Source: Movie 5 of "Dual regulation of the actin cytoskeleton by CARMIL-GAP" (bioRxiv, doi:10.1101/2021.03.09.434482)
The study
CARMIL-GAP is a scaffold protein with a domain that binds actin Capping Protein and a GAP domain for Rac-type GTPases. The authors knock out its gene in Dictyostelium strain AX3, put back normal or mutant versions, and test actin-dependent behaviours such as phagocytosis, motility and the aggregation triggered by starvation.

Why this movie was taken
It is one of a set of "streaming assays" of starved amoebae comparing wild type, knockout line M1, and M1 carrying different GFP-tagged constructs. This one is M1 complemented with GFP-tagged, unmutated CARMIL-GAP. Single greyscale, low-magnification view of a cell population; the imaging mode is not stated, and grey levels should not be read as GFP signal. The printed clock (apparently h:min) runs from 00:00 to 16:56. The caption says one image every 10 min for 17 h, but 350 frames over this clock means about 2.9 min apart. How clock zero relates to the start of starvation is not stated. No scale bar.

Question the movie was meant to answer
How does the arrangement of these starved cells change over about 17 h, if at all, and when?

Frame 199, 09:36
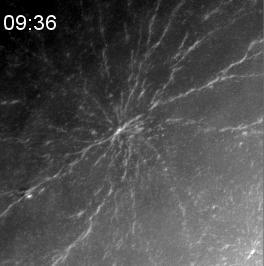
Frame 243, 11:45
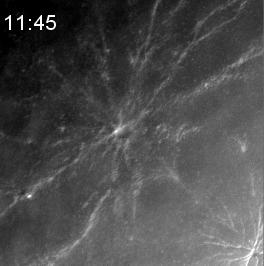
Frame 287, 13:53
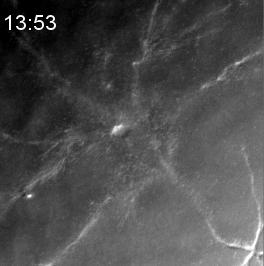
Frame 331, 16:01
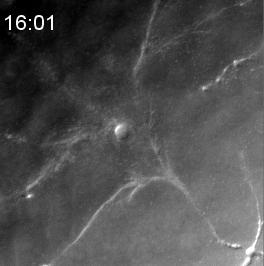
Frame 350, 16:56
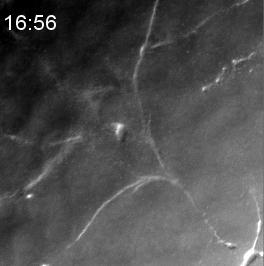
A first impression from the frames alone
Established streams abandon a living centre and are rebuilt as a trunk to a later one. Seen: streams that converged on the central knot until about 10:40 widen and fray from about 11:00. Cells then realign into an arc, a forked trunk (13:33) and finally a nearly continuous strand that passes the still-present first mound (16:56). The second centre had clear streams only from about 10:10, yet it wins. Known: larger or faster cAMP sources can entrain weaker ones, but capturing mature streams after a mound has formed is less routine. Inference: the first centre stopped signalling effectively while its cells stayed able to respond. Incomplete rescue of CARMIL-GAP function in the centre is possible but unshown.

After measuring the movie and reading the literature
Later gathering centre takes cells from older mound
In one movie of starved amoebae, movement in the corridor between two gathering points reverses over about two hours toward the newer point, at a time when brightness rings centred on the older one can still be measured.

First, the limits. This is one event in one movie. No cell was tracked through a reversal, there is no cAMP readout, and no waves from the winning centre were detected (0 of 10 windows). Cause and mechanism are therefore untested.

Starved Dictyostelium amoebae follow cAMP signals to a centre, joining head to tail into streams. Here a central centre (C1) recruits the field first and a corner centre (C2) appears later. The first reader saw C1's streams fray and a trunk form to C2. That is in the pixels.

Motion analysis adds a direct result. Along the line between centres, movement is toward C1 until about frame 177; from about frame 187 (09:00) a boundary sweeps in from C2, reaching about 25 px from C1 by frame 222 (10:43), and motion behind it is toward C2. It holds in 4 usable analysis variants and fails in 2 dominated by static texture. Takeover thus starts about two hours before the visible fraying.

It is also partial. Of nine boxes, three clearly reverse, one swings, and five do not. Late C1-ward signs near the junction, frames 312-342, are unexplained. The boundary seems faster than the one streak I could read by eye, and the old eastern stream fans into oblique strands. I infer that some recruited cells turned in place; an all-lawn origin for the trunk is not excluded.

Did C1 fall silent first? Probably not. With flicker removed, C1-centred rings exceed 12 shuffles clearly at frames 175-235, while the corridor reverses, and marginally in three later windows; five of ten windows fail. One failing window, 150-185, is when cells plainly move to C1, so a failed test does not mean silence. That C1 fades near frame 310, when its southern neighbours leave, is only a suggestion.

No other movie demonstrates a repeat. Wild type lacks a matched second centre, the CPI mutant shows a possible late local capture not tested by motion, and the other two make no streams. Nothing here links the event to CARMIL-GAP.

The paper prints the forked trunk in Fig. 6, column 3, without comment; the text passages read mention only rescue. The nearest paper opened shows centres entraining neighbours' territories (PMC10027319). What remains new is small: reversal in a corridor of formed streams beside a persisting mound whose rings are still measurable, seen once.

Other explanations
1. C1 had stopped signalling before the reversal. 0.15: contradicted by rings in 2 clear windows (175-235) covering the corridor reversal; silence after ~310 is possible but not shown.
2. The trunk is built mainly from lawn cells never recruited by C1. 0.15: earlier C1-ward motion in the same boxes and fraying of the eastern stream argue against, but without cell tracks it is not excluded.
3. C2 entrains by faster waves. 0.45 as mechanism: ordinary in this organism, but 0 of 10 windows show C2 rings. The test is weak for C2, which sits at the frame edge, and for fast waves.
4. Local gradient or stream-tip/contact guidance toward C2. 0.25 as mechanism: compatible with C1 rings coexisting with C2-ward motion; untested.
5. Incomplete CARMIL-GAP rescue. Cannot tell from one field without a matched wild-type pair of centres.
6. Drift, focus, flicker or splice. Below 0.03 for the reversal: opposite directions coexist in the same frames and no frames repeat.
(1, 2 and 6 compete with the reading; 3-5 are mechanisms within it.)

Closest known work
NEAREST: PMC10027319 (opened, passages): light-driven centres with rising pulse frequency entrain neighbouring centres' territories, and other pulse rates are overridden by natural centres. Same: one centre takes another's territory. Left as new: movement reversing in a corridor of formed streams beside a persisting mound, with the loser's rings still measurable, in 1 movie.
PMC6478855 (opened, passages): waves persist in streams and mounds; competing centres appear in regenerating slugs. No stream reversal in the passages read.
PMC6592521 (opened, passages): streams break and stop feeding the aggregate; break-up, not redirection.
PMC6408547 (opened, passages): model of centre formation; no capture in the passages read; cites Lee, Cox and Goldstein 1996 on competing patterns, not opened.
PMC5541345 (opened, passages): aggregate size and stream break-up; no capture in the passages read.
Seven searches returned no title or opening describing the same event; older, closed literature was not reachable.

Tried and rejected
Raw spectral peaks were mostly global flicker. A ~16-frame fray/tighten cycle of the trunk was not supported by autocorrelation. Kymograph wave direction (period 2.7 frames, power ratio 1.8) was rejected as open to aliasing. Apparent C1-ward motion at ~72-110 px in frames 312-342 goes against a lasting reversal on that stretch; it lies at and just beyond the junction and may be stripe aliasing, so it is left unexplained. A C2 ring fit at 305-350 (R=0.71) had no matched null and was not supported in a check (0.24 vs null 0.28). Whole-field outward fraction does not distinguish the movies. A check returned nothing and was rerun smaller as a check.

